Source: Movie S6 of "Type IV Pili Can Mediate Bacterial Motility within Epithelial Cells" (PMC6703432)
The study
The authors infect cultured human epithelial cells with the bacterium Pseudomonas aeruginosa (strain PAO1) and use live imaging and bacterial mutants to study how the bacteria behave inside the host cell.

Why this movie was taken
It is part of a computational measurement of the speed of individual intracellular bacteria. Human corneal epithelial cells were imaged by wide-field fluorescence about 6 h after infection. The bacteria carry a GFP reporter of the type III secretion system. The text says a flagellin mutant (fliC::Tn) was used, to avoid counting swimming; the caption also names PAO1. Colours are computed in ImageJ, not raw fluorescence: each bacterium is coloured by its speed between frames, from violet/blue (0 µm/s) to red (1.8 µm/s; bar labelled "Twitching Speed"). Host cells are not shown. Left: control (labelled "Untreated"; caption says DMSO). Middle: 0.5 µM latrunculin A, which depolymerises actin. Right: 100 ng/ml nocodazole, which depolymerises microtubules. One frame per 10 s, about 5 min; clock in min:s. Scale bar 20 µm.

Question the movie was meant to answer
How do individual bacteria inside the host cells behave over time, and does their speed differ between control, latrunculin A and nocodazole?

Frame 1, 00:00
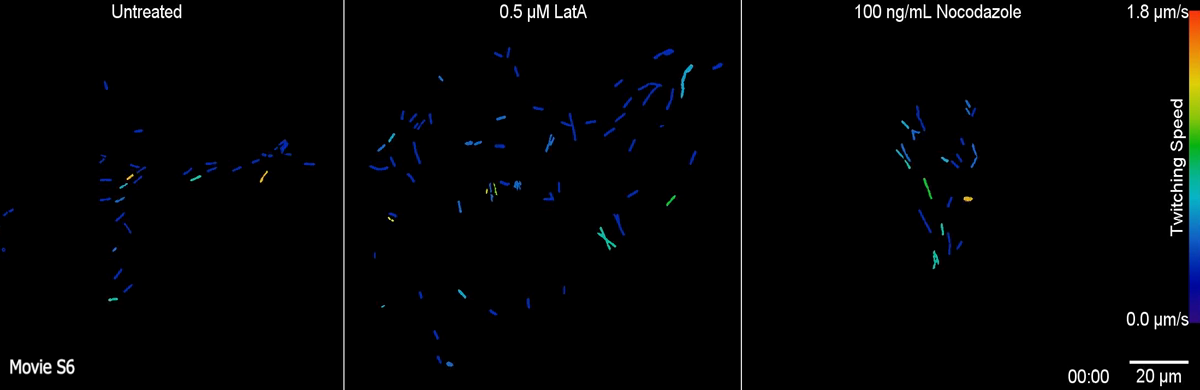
These are Pseudomonas aeruginosa inside human corneal epithelial cells about 6 h after infection. They are visible because they express the type III secretion reporter; bacteria not expressing it, and the host cells, are unseen. In other work, type III secretion and its effector ExoS let bacteria leave vacuoles for the cytosol, while non-expressing bacteria stay in vacuoles (PMC9765609). Two engines could move them there: their own type IV pili, which extend, attach and retract (twitching), or the host cytoskeleton, as when Listeria rides actin tails. Latrunculin and nocodazole test whether actin or microtubules are needed. If the bacteria lack flagellin, as the text says, swimming is excluded.

At this moment most bacteria in all three conditions are coded as nearly still, while a minority are coded as moving: single rods in control and nocodazole are scored well above 1 µm/s, and the fastest clear rod in latrunculin somewhat below that. A single image gives no distances, so these values cannot yet be checked against real travel. Slow and fast rods lie close together, suggesting that movement is intermittent or differs between individuals. Most rods are spread out singly, which fits a cytosolic population rather than one packed in a vacuole, but without host outlines this is inference. Crossed or unusually long shapes are probably touching or dividing bacteria scored as one, so their speeds are less certain.

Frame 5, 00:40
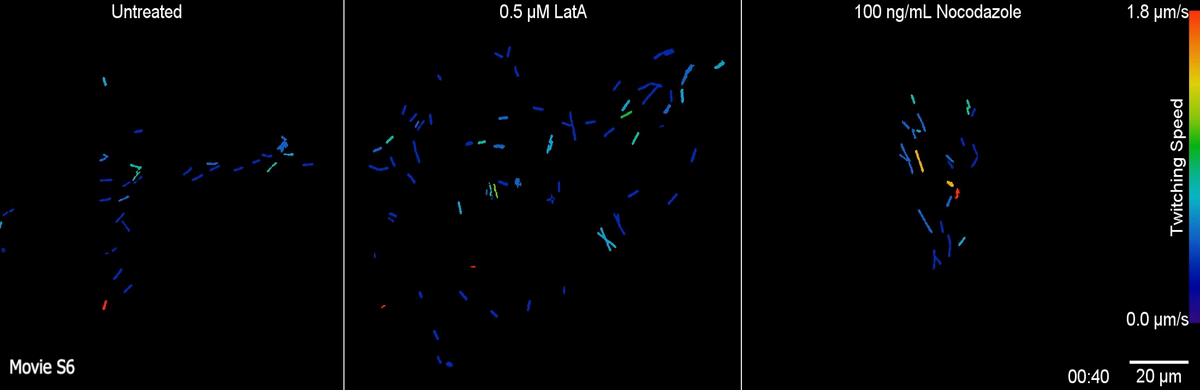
Individual bacteria are travelling on different, even opposite, headings, as expected if each carries its own motor. With nocodazole, a long rod advances along its own axis for about 10 µm in 40 s, and a compact bacterium on the other side of the group covers about 8 µm in the same general sense but at a different angle. A third rod runs the opposite way, down the group, by about 12 µm: about 5 µm in the first 10 s, a near pause for 20 s, then nearly 6 µm in the last 10 s. Its bursts reach 0.5–0.6 µm/s, and neighbours a few micrometres away barely shift. Opposed paths among stationary rods argue strongly against drift or bulk cytoplasmic flow, and weaken the case for dependence on microtubules. Pilus retraction could explain them, but pili are not visible.

In the control, a rod creeps about 4.5 µm toward a cluster and another, at the lower end of its group, swings from flat to steep while shifting about 4 µm; most hold position. With latrunculin, rods mostly make small shifts, so modest activity continues without an intact actin network, assuming the drug worked.

The coded speeds describe the step just completed and run several times above measured displacement, so they mark who moved rather than how fast; tiny fast-coded spots may be tracking errors.

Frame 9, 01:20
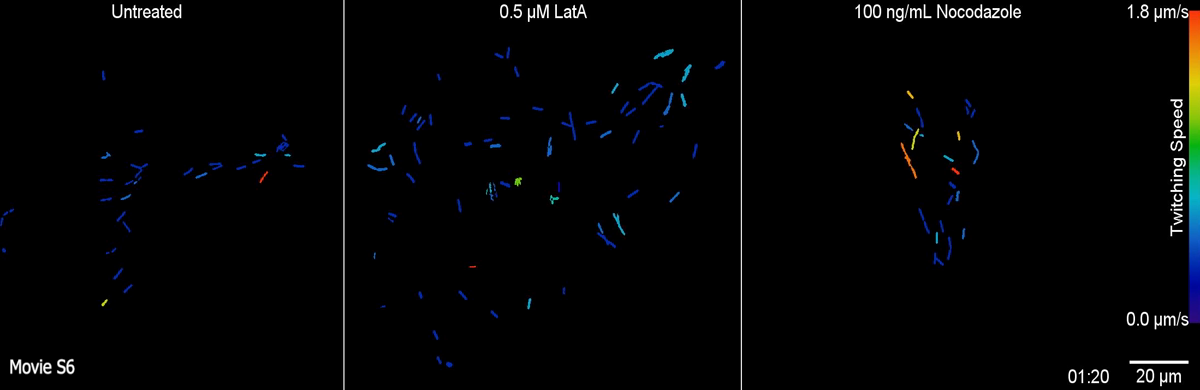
Bacteria advance, turn and back up, with and without drug. In the control, the rod that had crept toward the cluster halts for about 20 s, then withdraws about 4.5 µm almost along the path it came by, at up to about 0.2 µm/s and without turning round. Twitching *P. aeruginosa* is known to reverse by switching the pole that deploys pili, spontaneously or after a collision (PMC10519157), which fits, although pili are unseen and recoil from a host structure is possible.

With nocodazole, the long rod covers roughly another 8 µm, turns, briefly appears bent, and comes to lie among the rods higher up. At the base, a rod draws away from a branched cluster, advances a few micrometres and stalls; near the upper right, another moves almost 4 µm forward and slips back more than 1 µm. In the last 10 s one of two neighbouring rods near the centre moves off by nearly 4 µm. Stop-start motion, pivots and reversals fit pili pulling at poles better than steady microtubule transport; collisions could also turn rods.

With latrunculin, a crossed pair resolves into two offset rods, but hardly any bacterium moves more than 2 µm. Average displacement is lowest there and highest in nocodazole (about 0.025 and 0.065 µm/s; control about 0.04), in one field each. A tiny latrunculin speck is coded fastest without having moved.

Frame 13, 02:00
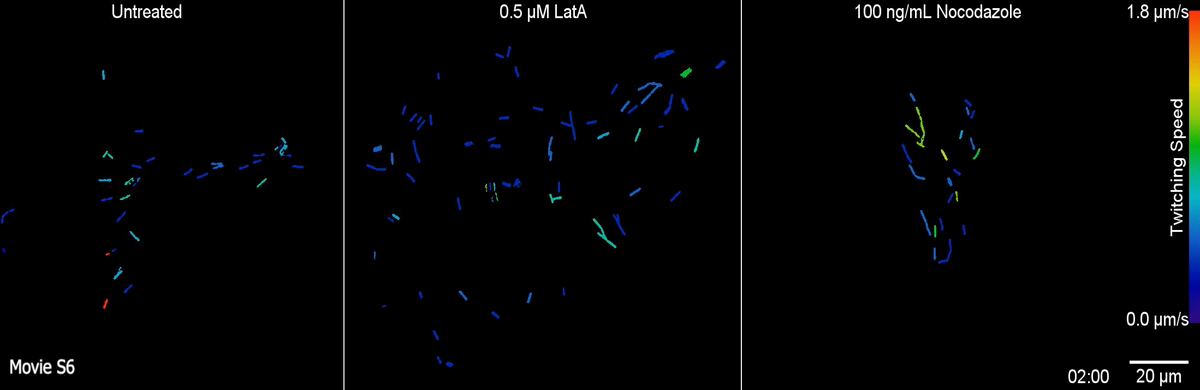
The bacteria move in short jumps and turns rather than long runs. In the control, a rod in the lower group advances about 4 µm along its own axis in two jumps of nearly 2 µm, each within 10 s and separated by a stall, so intermittent pulling also occurs without drug. The control rod that had reversed slows and stops after a further 2 µm.

With nocodazole, a short rod near the centre swings to a steeper angle over the last 10 s, moving only a micrometre or so, and another below it tilts and returns. At the base of the group, one arm of a V swings to lie beneath a curved neighbour while the other arm stays put, then shifts about 2 µm. Such turning in place could come from pili pulling unevenly at one pole, though neighbours or host structures could also push rods around.

A long, kinked shape on the left resolves into two end-to-end parts, the lower one bent. It was probably several touching or dividing bacteria; it is not the rod that travelled earlier, which has joined the rods above it. Merging also distorts speed: nearly still rods joined into one branched shape are coded fast.

With latrunculin only small rearrangements persist. Average displacement again runs nocodazole, control, latrunculin, but each is a single field.

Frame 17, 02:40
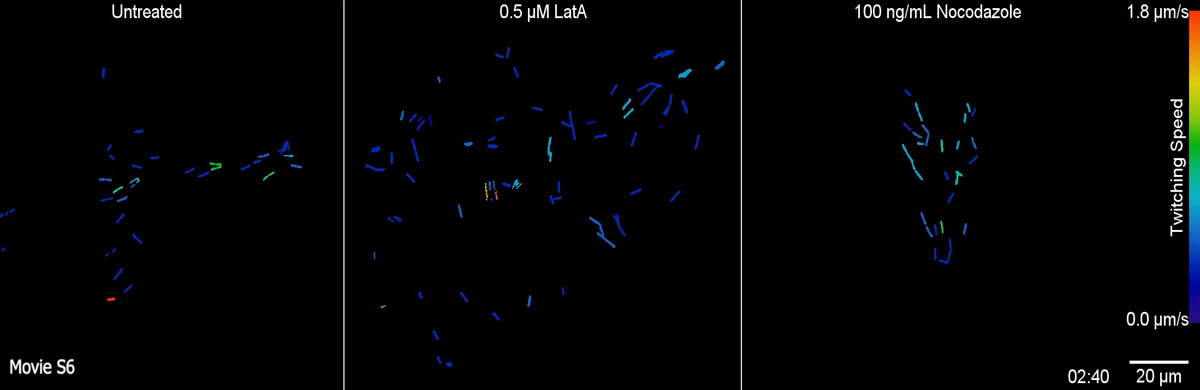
Some bacteria still travel, but in short runs that end in stalls or turns. Below the centre of the nocodazole group, a short rod moves about 5–6 µm in 20–30 s, at roughly 0.2–0.3 µm/s, until it touches a neighbour, then stays there for the last 10–20 s. Contact may have blocked it, or its motor may have paused. Another rod rocks between tilted and upright while moving about 3 µm, and at the upper edge two rods shift about 2 µm while a third beside them hardly moves. This independence still suggests pulling by each bacterium's own pili, with collisions and host structures possibly redirecting them.

A chain of touching rods at the upper left, which the earlier long-distance traveller had joined, comes apart into distinct rods, one of them bent; it was coded fast just beforehand while hardly moving, because merged shapes mislead the scoring.

In the control, a rod leaves a small pile and moves about 4–5 µm, mostly within 20 s, then slows, while a lower rod swings to a new angle almost in place. With latrunculin, one rod slides about 2 µm while a parallel stack coded fast stays put. Movement persists under both drugs, and in this interval the control is about as active as the nocodazole group.

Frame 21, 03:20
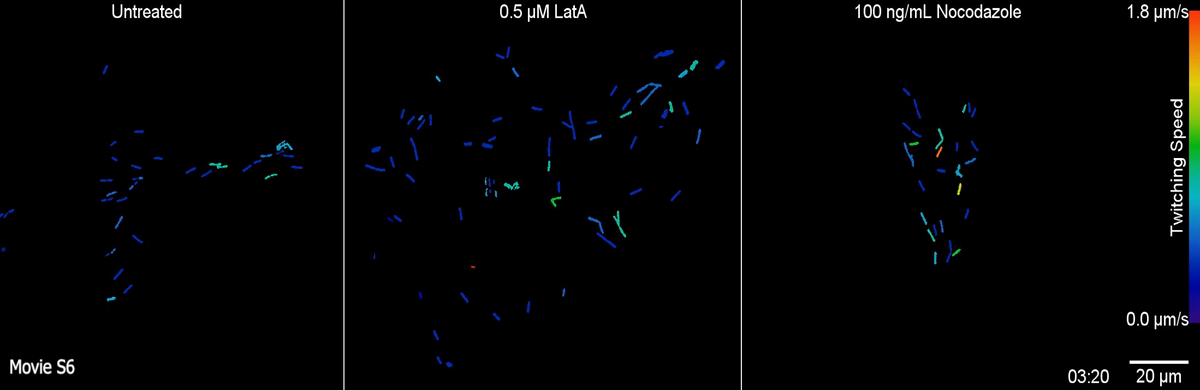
Bacteria in nocodazole move in short bursts, each followed by arrest, so a pulling motor still works in drug meant to remove microtubules. A rod at the right edge of the group advances about 4 µm in 10 s (0.4 µm/s), creeps another micrometre, then stays put for 20 s. On the left, the lower part of a long shape detaches, slides about 4 µm along its own axis and stops; it was probably a separate bacterium, perhaps a recent daughter. Near the centre, a rod swings from steep to nearly horizontal in 20 s while shifting only about 2 µm. Sudden release or retraction of polar pili could explain such runs and pivots; on glass-like surfaces twitching cells alternate slow pulls with fast slingshots as pili act (PMC4263163). Contact forces remain possible: a bent pair drifts sideways about 4–5 µm until it meets a neighbour, which then shifts.

Control and latrunculin bacteria mostly hold position. Only about one tracked step in fifty exceeds 1 µm in either, against nearly one in four with nocodazole. The contrast is real in these fields, but the control was livelier shortly before, so a few cells over 40 s cannot establish a drug effect.

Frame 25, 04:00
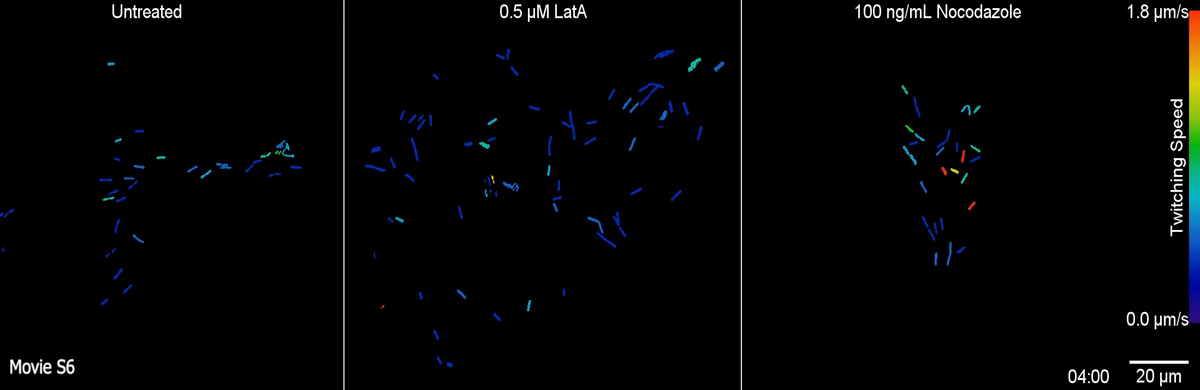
With nocodazole, neighbouring bacteria start and stop at different times, so each probably has its own motor. Near the centre, the branched cluster separates into two rods. One draws away about 1.5 µm, then moves another 2.5 µm in the last 10 s and turns upright, while its former partner shifts about half as far and tilts the other way. A rod below them creeps about 4 µm over 40 s. Another, on the right edge, stays nearly still for 30 s, then jumps about 2 µm and tilts. A rod just left of the cluster swings sharply while moving only about 2 µm, as uneven pulling by polar pili could produce, though contact with unseen host structures could also turn it.

With latrunculin, one rod swings and slides about 3.5 µm over 40 s until it lies parallel beside a neighbour, among the clearest travel under that drug, at no more than about 0.1 µm/s. In the control, a rod slides about 3–4 µm along its own axis and another, at the lower end, flips through roughly 70–80° twice in 20 s, shifting about 2 µm each time; both are coded near the maximum while they move. Pulling therefore seems to survive either drug, with the latrunculin bacteria the least mobile in this field.

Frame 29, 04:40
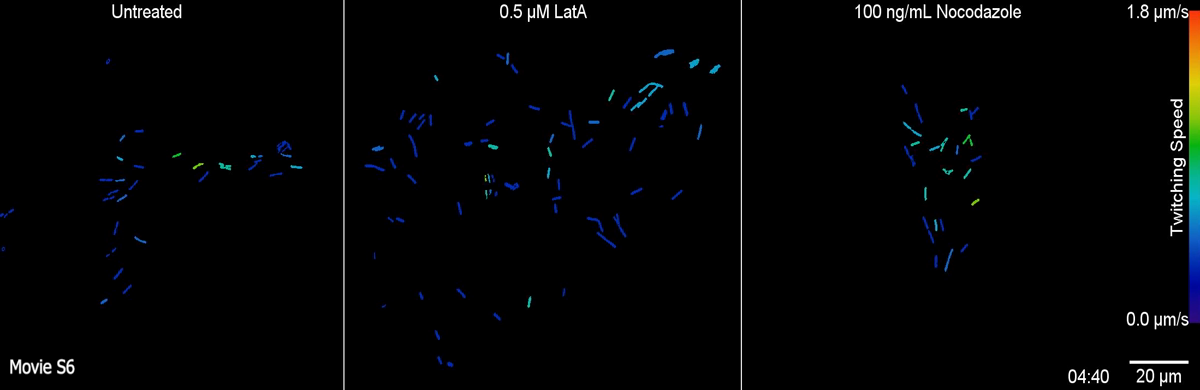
Bacteria in nocodazole still reverse and pull in bursts, now often ending against a neighbour. Near the centre, a rod swings from steep to horizontal while shifting about 3 µm away from its neighbour, then over the next 20 s returns 2–3 µm until the two touch. Such back-tracking is known in twitching *P. aeruginosa*, which can switch the pole that extends pili (PMC10519157); here the switch is a guess, since rebound from a host structure could look similar. A rod that had just turned upright stays nearly still for 10–20 s, jumps about 3 µm in 10 s, then slows as its tip meets another rod approaching by about 2 µm. Two moving toward each other argues against a common flow.

In the control, one rod advances about 5 µm over 40 s, and a second slides on about 3 µm along its axis, so directed travel also occurs without drug. Latrunculin bacteria mostly hold position, with small rearrangements. Leaving aside merged shapes, whose coded speeds mislead, displacement is again largest with nocodazole and smallest with latrunculin in these fields.

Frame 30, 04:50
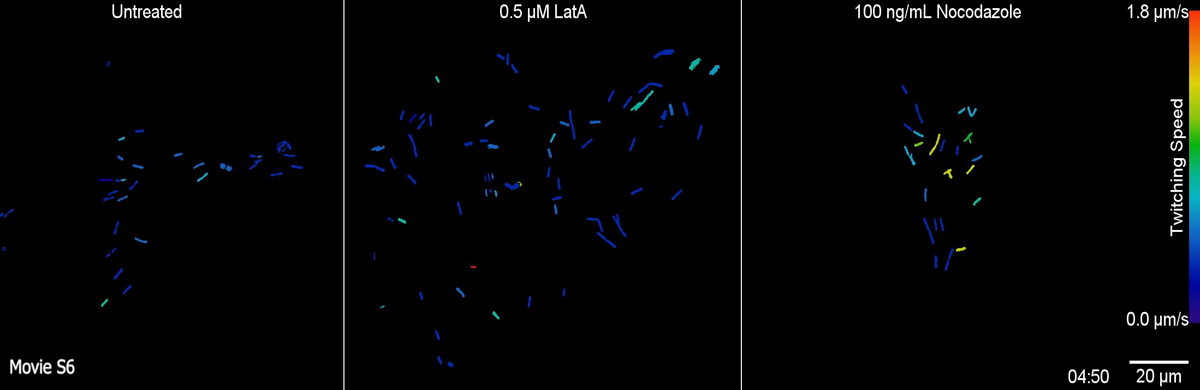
Bacteria in nocodazole pivot and re-pair rather than travel, so their motors still act without visibly carrying them far. Near the centre, two touching rods part: one appears to stay put while the other shifts about 2–3 µm and lines up end to end with a neighbour that swings from nearly flat to steep. Just below, one arm of a cluster flips downward. At the base, a short rod turns almost horizontal and shifts about 1 µm toward the tip of a long, still rod. Pili pulling from one pole could turn rods this way, but pushing between touching bacteria is also possible.

A single rod on the right, coded above 1 µm/s, moves less than 2 µm in 10 s (under 0.2 µm/s), so the coded values remain several times too high. With latrunculin, the fastest-coded object is the same tiny speck that has repeatedly vanished and reappeared in place, coded at the maximum most times it returned; it is a tracking error, not a moving bacterium. Control bacteria barely shift. Over nearly 5 min, movement persists under both drugs, so neither filament system appears essential, assuming both drugs worked. Displacement over the whole sequence is largest in the nocodazole field and smallest in the latrunculin field.

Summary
*P. aeruginosa* expressing the type III secretion reporter move inside corneal cells individually and in bouts. Most hold position while a few advance, turn or reverse. At 00:00 slow and faster-coded bacteria already coexist. By 00:40, with nocodazole, two rods travel about 8–10 µm while a third runs about 12 µm the opposite way, in bursts of 0.5–0.6 µm/s. Short bursts, stalls and pivots follow, including 4 µm in 10 s before 03:20; near 04:40 one rod reverses and two move toward each other. Untreated bacteria show the same repertoire less often: one creeps 4.5 µm, then by 01:20 backs up the same distance without turning round, another steps forward 4 µm in two jumps by 02:00, and one advances about 5 µm by 04:40. Latrunculin bacteria move least; one pivots and slides about 3.5 µm by 04:00. Independent, stop-start, reversible motion argues against bulk flow and fits retracting type IV pili. Pili are not visible here, but in the study's companion movie *pilA* and *pilT* mutants grow as compact clumps inside cells, whereas the parent spreads. Contact with neighbours or host structures could still turn rods.

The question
Individual bacteria alternate between rest, short runs, reorientation and reversal, and movement occurs in all three conditions. Intact actin or microtubules therefore do not appear strictly required, assuming the drugs worked and, as the text says, flagellin was absent; in a companion movie with both drugs together the bacteria are still scattered through cells. Displacements do differ between these fields: tracked objects average about 0.04 µm/s in control, 0.025 with latrunculin and 0.065 with nocodazole, and steps above 1 µm in 10 s make up about 8, 2 and 19%. The gap between nocodazole and control narrows to nothing from 02:00 to 02:40. Most of each average is resting time; clear runs are 0.2–0.4 µm/s with rare peaks near 0.6. The coded speeds are several times higher than these displacements. They broadly follow who moved, except for flickering specks and merged shapes. With one field and probably few host cells per condition, the difference cannot be assigned to the drugs; checked tracks from many cells are needed.

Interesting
1. Nocodazole bacteria move repeatedly, yet their group keeps nearly the same narrow footprint from 00:00 to 04:50. The host membrane or organelles may confine them. The footprint is clear, its cause uncertain; labelling membrane, nucleus and vacuoles would test this.

2. Active rods lie beside still ones throughout. Bacteria may differ in pilus activity, or be jammed. Vacuolar trapping is less likely for reporter-expressing bacteria, since in other work expressing cells reach the cytosol and non-expressing ones stay in vacuoles (PMC9765609). Confidence is high for the heterogeneity over five minutes, low for its cause. Pilus labelling, a vacuole marker and longer tracking at 10 s, with *pilA* (no pili) and *pilT* (poor retraction) mutants, could separate these.

3. Several nocodazole runs stop at a neighbour (02:40, 04:40), and touching rods later part (04:50). Contact could block motion, or bacteria could adhere by pili; on surfaces, collision can also trigger reversal (PMC10519157). Coincidence in a crowded group is possible. Confidence is low to moderate. Comparing stopping and reversal rates after contact with randomized tracks, at faster frame rates and in pilus mutants, would test this.

